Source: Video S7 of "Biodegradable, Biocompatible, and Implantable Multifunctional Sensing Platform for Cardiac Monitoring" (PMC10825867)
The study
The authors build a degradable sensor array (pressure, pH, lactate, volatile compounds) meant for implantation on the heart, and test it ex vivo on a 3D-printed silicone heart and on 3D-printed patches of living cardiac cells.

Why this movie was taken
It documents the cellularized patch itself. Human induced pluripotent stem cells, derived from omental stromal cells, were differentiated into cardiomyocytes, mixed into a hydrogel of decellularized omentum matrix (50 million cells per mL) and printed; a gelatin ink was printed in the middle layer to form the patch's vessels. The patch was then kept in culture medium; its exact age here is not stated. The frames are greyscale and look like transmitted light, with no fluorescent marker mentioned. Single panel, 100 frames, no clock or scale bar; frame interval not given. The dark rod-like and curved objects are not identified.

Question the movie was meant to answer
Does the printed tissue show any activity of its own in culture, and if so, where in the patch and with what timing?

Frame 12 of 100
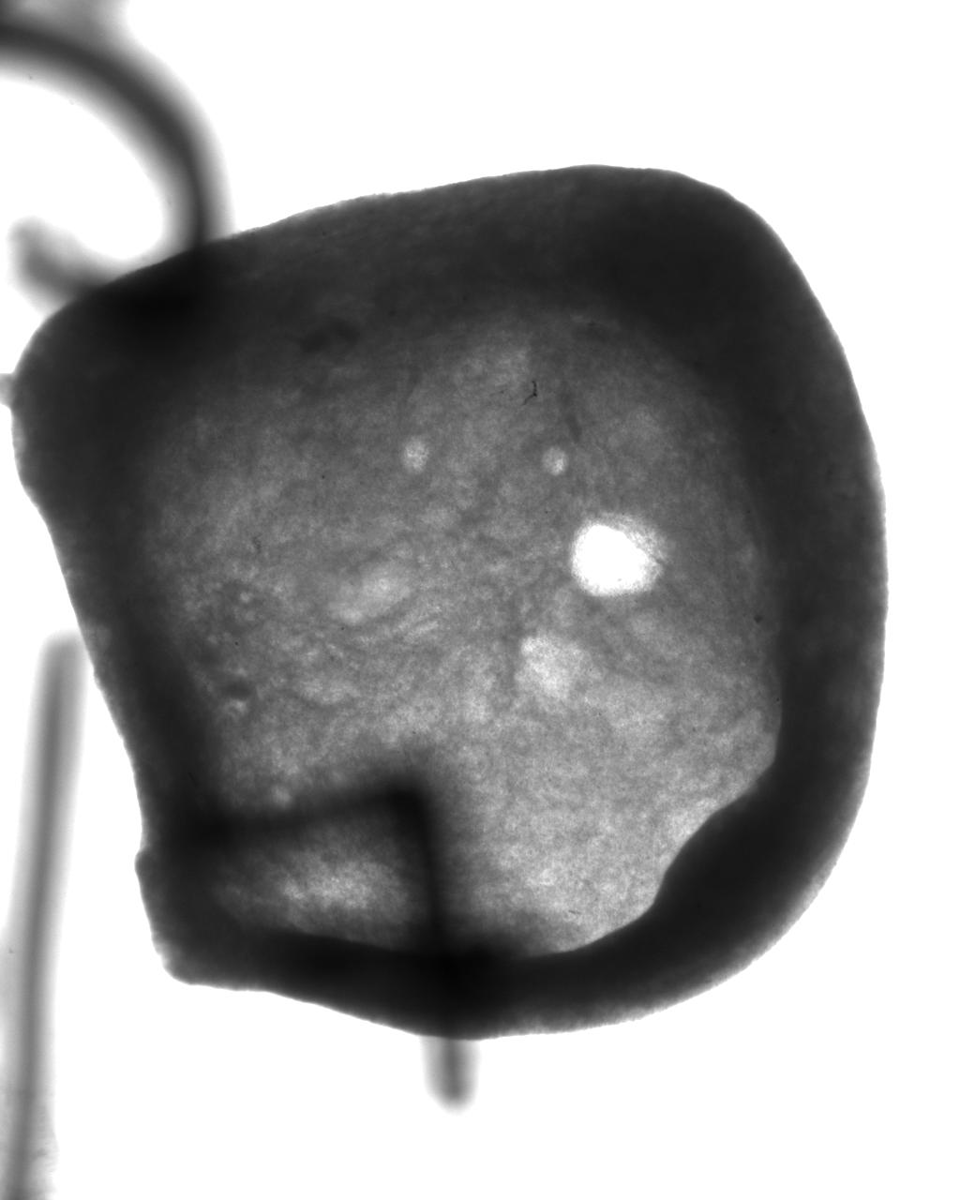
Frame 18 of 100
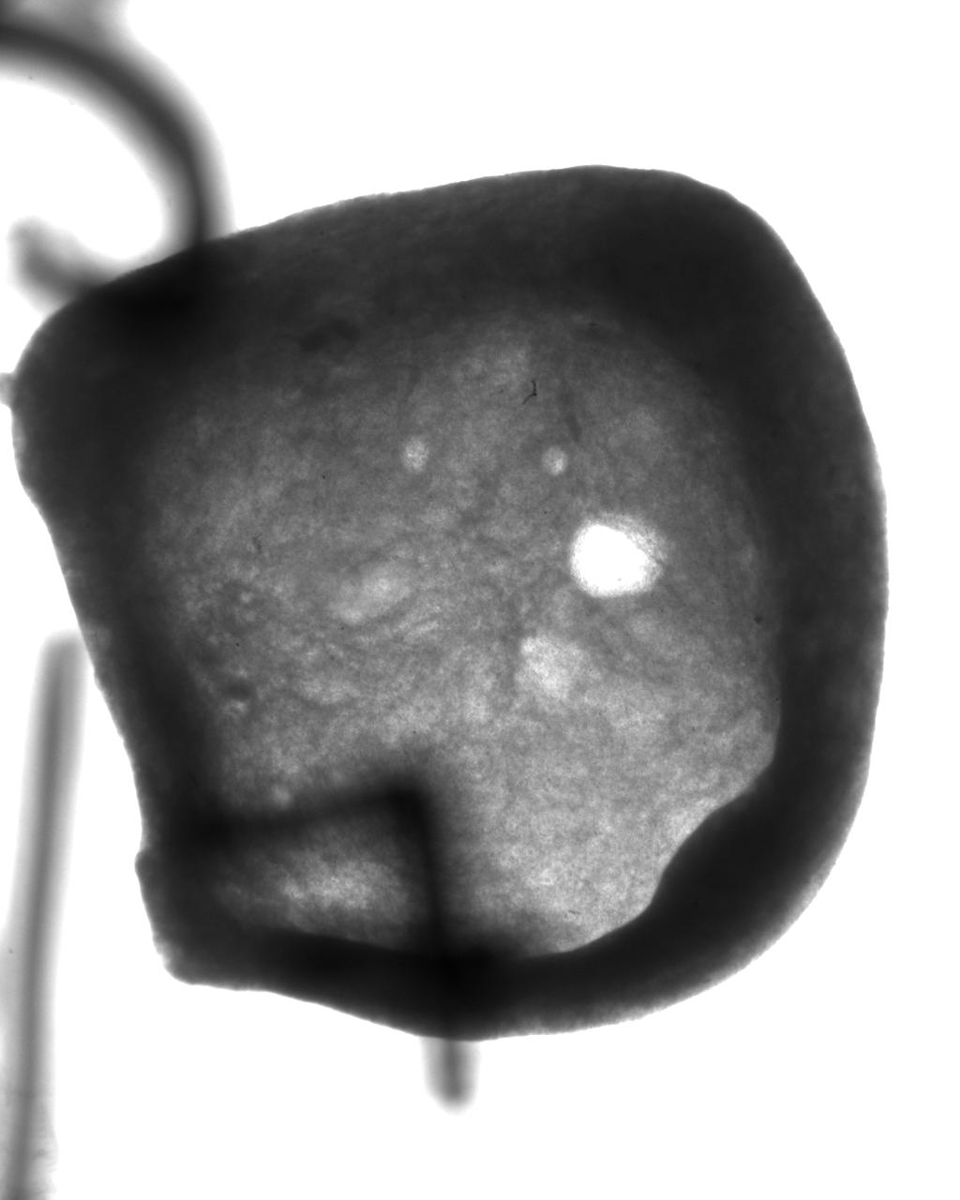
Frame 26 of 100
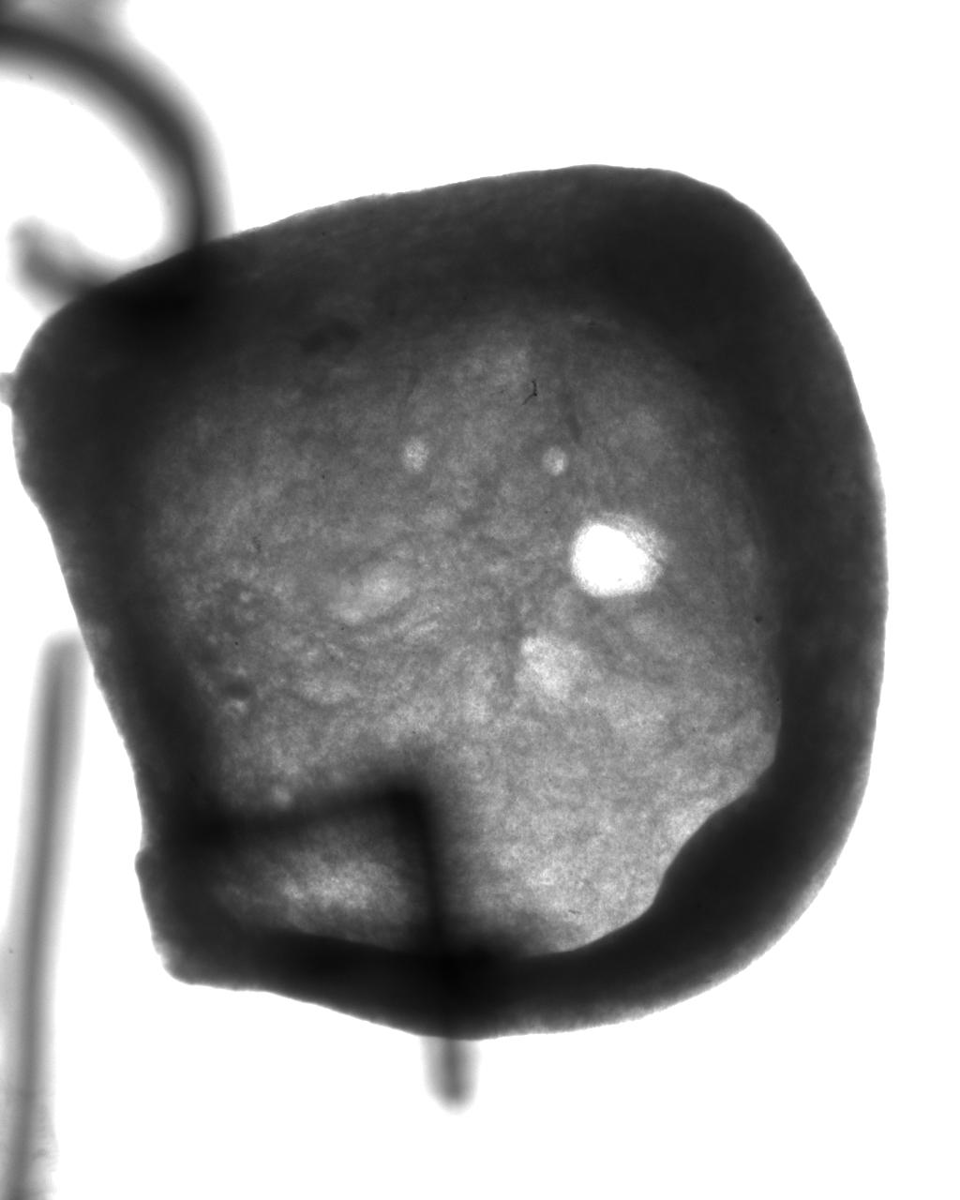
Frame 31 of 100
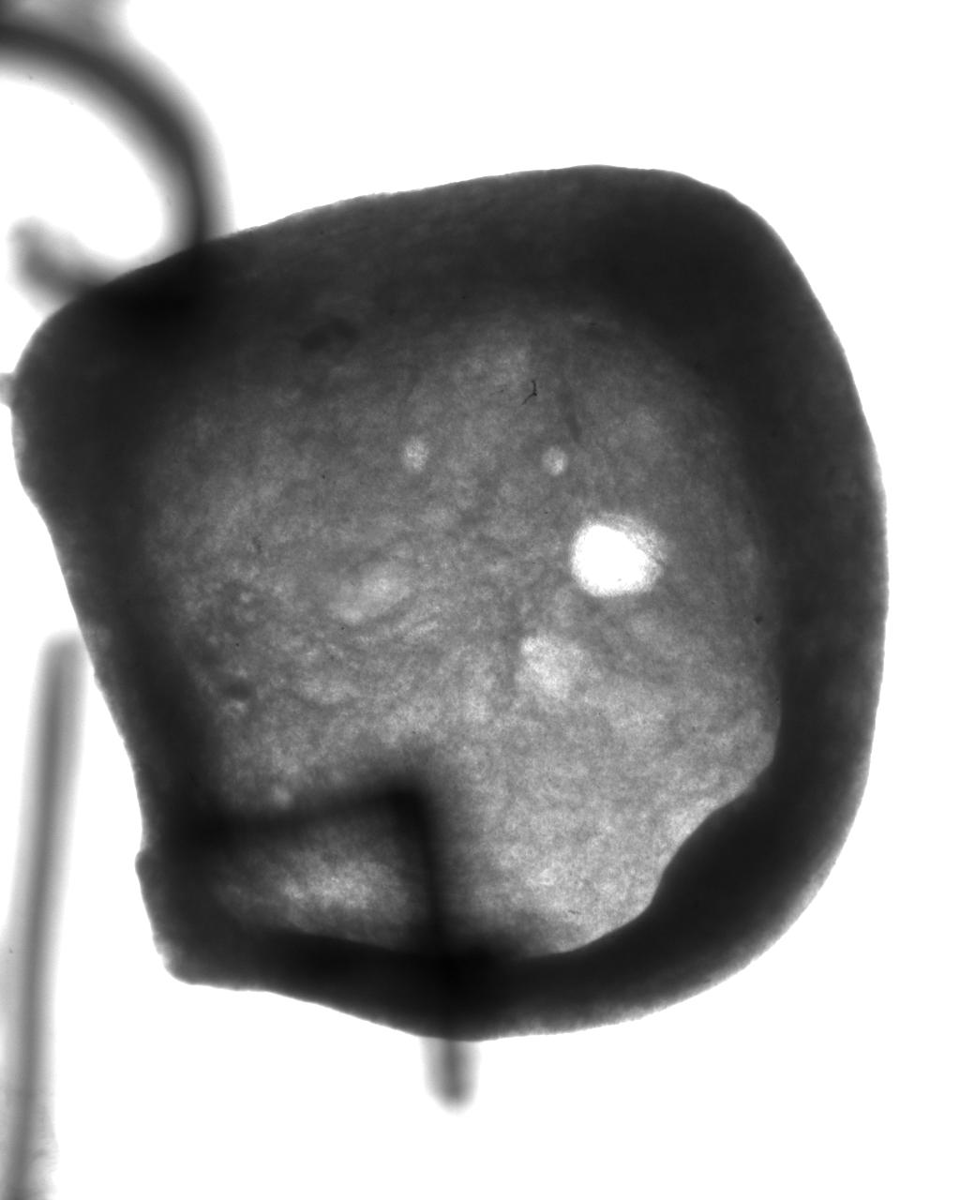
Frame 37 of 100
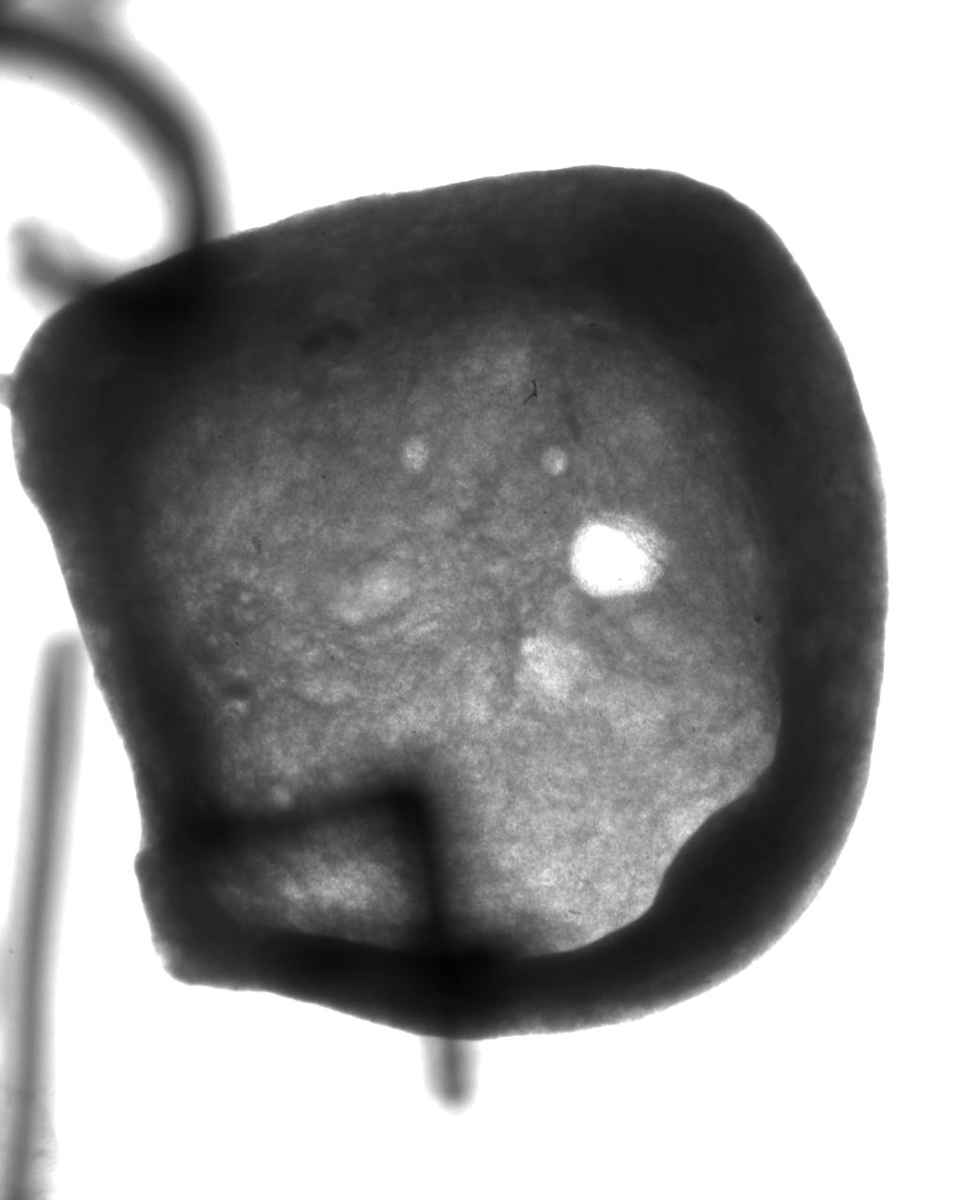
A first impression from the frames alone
The sheet follows the rim about 5:4, with intervals that shorten before the dropped beat, as in Wenckebach block. The notes put the gap closures at frames 13, 30, 45, 58 and 82. The sheet's intervals are therefore about 17, 15, 13 and 24 frames, against a steady rim interval of about 13.5. From the preceding inward extreme of the bulge (5, 19, 32, 46, then 72 to 73) the delays are about 8, 11, 13, 12 and, after the pause, 9 to 10. It is established that in classical Wenckebach conduction the delay grows by ever smaller steps, so the follower's intervals shorten before the drop, the pause is shorter than two driver intervals, and the delay then resets. All three appear here: 17-15-13, then 24 frames against 27 for two rim cycles, then a shorter delay. Four sheet intervals (69 frames) also span about five rim cycles (67 to 68 frames). The earlier notes named Wenckebach only by analogy; this interval pattern is a sharper argument for a driven sheet with a weak electrical junction over a free local pacemaker. It is inference from one sequence, read to about one frame, and the slight fall from 13 to 12 is within that error. The second miss comes after a single conducted beat, so block may be deepening.

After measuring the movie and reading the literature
One spot in printed heart patch skips beats
In one printed patch of human heart cells, the tissue around a small hole contracts on its own timing, answering at most 5 of 7 beats of the steadily beating rim, but five contractions cannot show whether the rim drives it with a growing delay and dropped beats (Wenckebach block) or it simply beats by itself.

Tests that would settle the cause (pacing, voltage or calcium imaging, isolating the area, many cycles) cannot be run on this movie, and those that could be run do not favour Wenckebach block over a free focus.

What is seen is firm. The patch's thick rim beats every 13.4 frames with little jitter. The bright hole in the thin centre shrinks five times, at frames 13, 30, 45, 58 and 83, far above noise, and lies still between frames 66 and 77 and after 88 while the rim goes on. All sides close inward. A control at 240 places found this four-sided closing at 11, all in one block at the hole. Passive pulling, focus, flicker and splicing do not explain it. Counted by the bulge, five of seven judgeable rim beats are followed by a closure. Elsewhere the picture is not a clean two-rhythm one: the mid-sheet also has motion off the rim frequency that I could not resolve.

The first reader's peak times are right; the argument built on them is weaker. Intervals of 16, 15 and 13.5 shorten only at peak closure. At the start of contraction they are 15.6, 14.5 and 15.3, and at half-closure shortening survives in 4.4% of noisy resamples. The fourth peak came early because that contraction was small and brief. Delay after the rim does rise over four beats (6.3, 8.2, 9.5, 11.1 frames), but any slower oscillator drifts this way. The third step exceeds the second for four of five rim sites, and the delay after the miss is 8.45, not 6.3. An unlocked focus with one pause reproduces rising delays, a miss and a shorter delay in 16-41% of simulations; rim-phase clustering is no better than chance. A strictly clock-like free pacemaker fits badly: it predicts 69 or 84, observed 78.

The clock is inferred: Fig. S15B spans 5.3 s with peaks about 0.72 s apart, so about 0.053 s per frame. The delays would then be 0.3-0.6 s, long beside propagation above 10 cm/s in a similar patch (PMC6548966), though mechanical delay is included. The left and lower sides of the hole move slightly before the right and top.

The paper says the patch beats and plots one trace; Figs 5, S13-S16 show no second rhythm. Nearest opened work is non-1:1 entrainment of human stem-cell heart spheroids (PMC12900431). What is left is a new setting for a known kind of behaviour, in one patch and five contractions, with its mechanism open.

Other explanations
1. Independent irregular local focus, about 40%. For: phase test not significant (37-65%) and pattern simulation 16-41%. Against: its pauses are unexplained; the simulation was given one pause, so it does not explain it. 2. Local pacemaker reset by the rim (modulated parasystole), about 30%. For: human stem-cell spheroids are reset and entrained by periodic stimuli (PMC12900431). Against: no direct sign of resetting here. 3. Rigid free pacemaker with missed beats: unlikely (under 5%); beats 1-4 predict 68.9 or 84.0, observed onset 77.8, but extrapolated from four beats. 4. Passive pulling by the rim, or two beating periodic motions: disfavoured; four sides converge at 11 of 240 sites, all at the gap, and flat stretches occur during full rim beats. Locally softer tissue at the hole could still shape the size of the movement. 5. Focus, flicker or splice: rejected; thresholds and displacement agree, no duplicates.

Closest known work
Nearest opened: PMC12900431 (passages): human iPSC cardiomyocyte spheroids paced by light, with phase resetting, N:M locking and parasystole models. Same: human stem-cell heart tissue under a periodic driver, not 1:1. Differs: imposed stimulus, action potentials, spheroids. PMC5929561 (passages): fused heart-cell spheroids, 102 ms delay and failure in 9/35 across a fibroblast spheroid; differs: paced, voltage-mapped. PMC6548966 (passages): omentum-gel printed iPSC patch, calcium propagation above 10 cm/s with a short delay at a 300 um vessel; differs: no missed beats in passages read. PMC12905712 (passages): clinical sinoatrial Wenckebach, the shortening-interval criterion. Left as new: only the setting, a spontaneous non-1:1 contracting area around a hole in one printed patch. Searches gave no direct match, but searched titles and abstracts only.

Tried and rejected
Duplicates and splice: none; frame 79 is the scale bar. Six gap thresholds viewed, five averaged; agree with margin displacement. Rim-harmonic removal: no change. Residual PCA for other foci: mixed components, none clean. Four-sided control at 240 sites: only the gap block positive. Delays against five rim sites and an unlocked-focus simulation: pattern not distinctive. Phase-lock test: not significant. S8: camera motion. My earlier statement that the rest of the sheet mainly follows the rim was too broad: mid-sheet convergence is mostly non-rim.

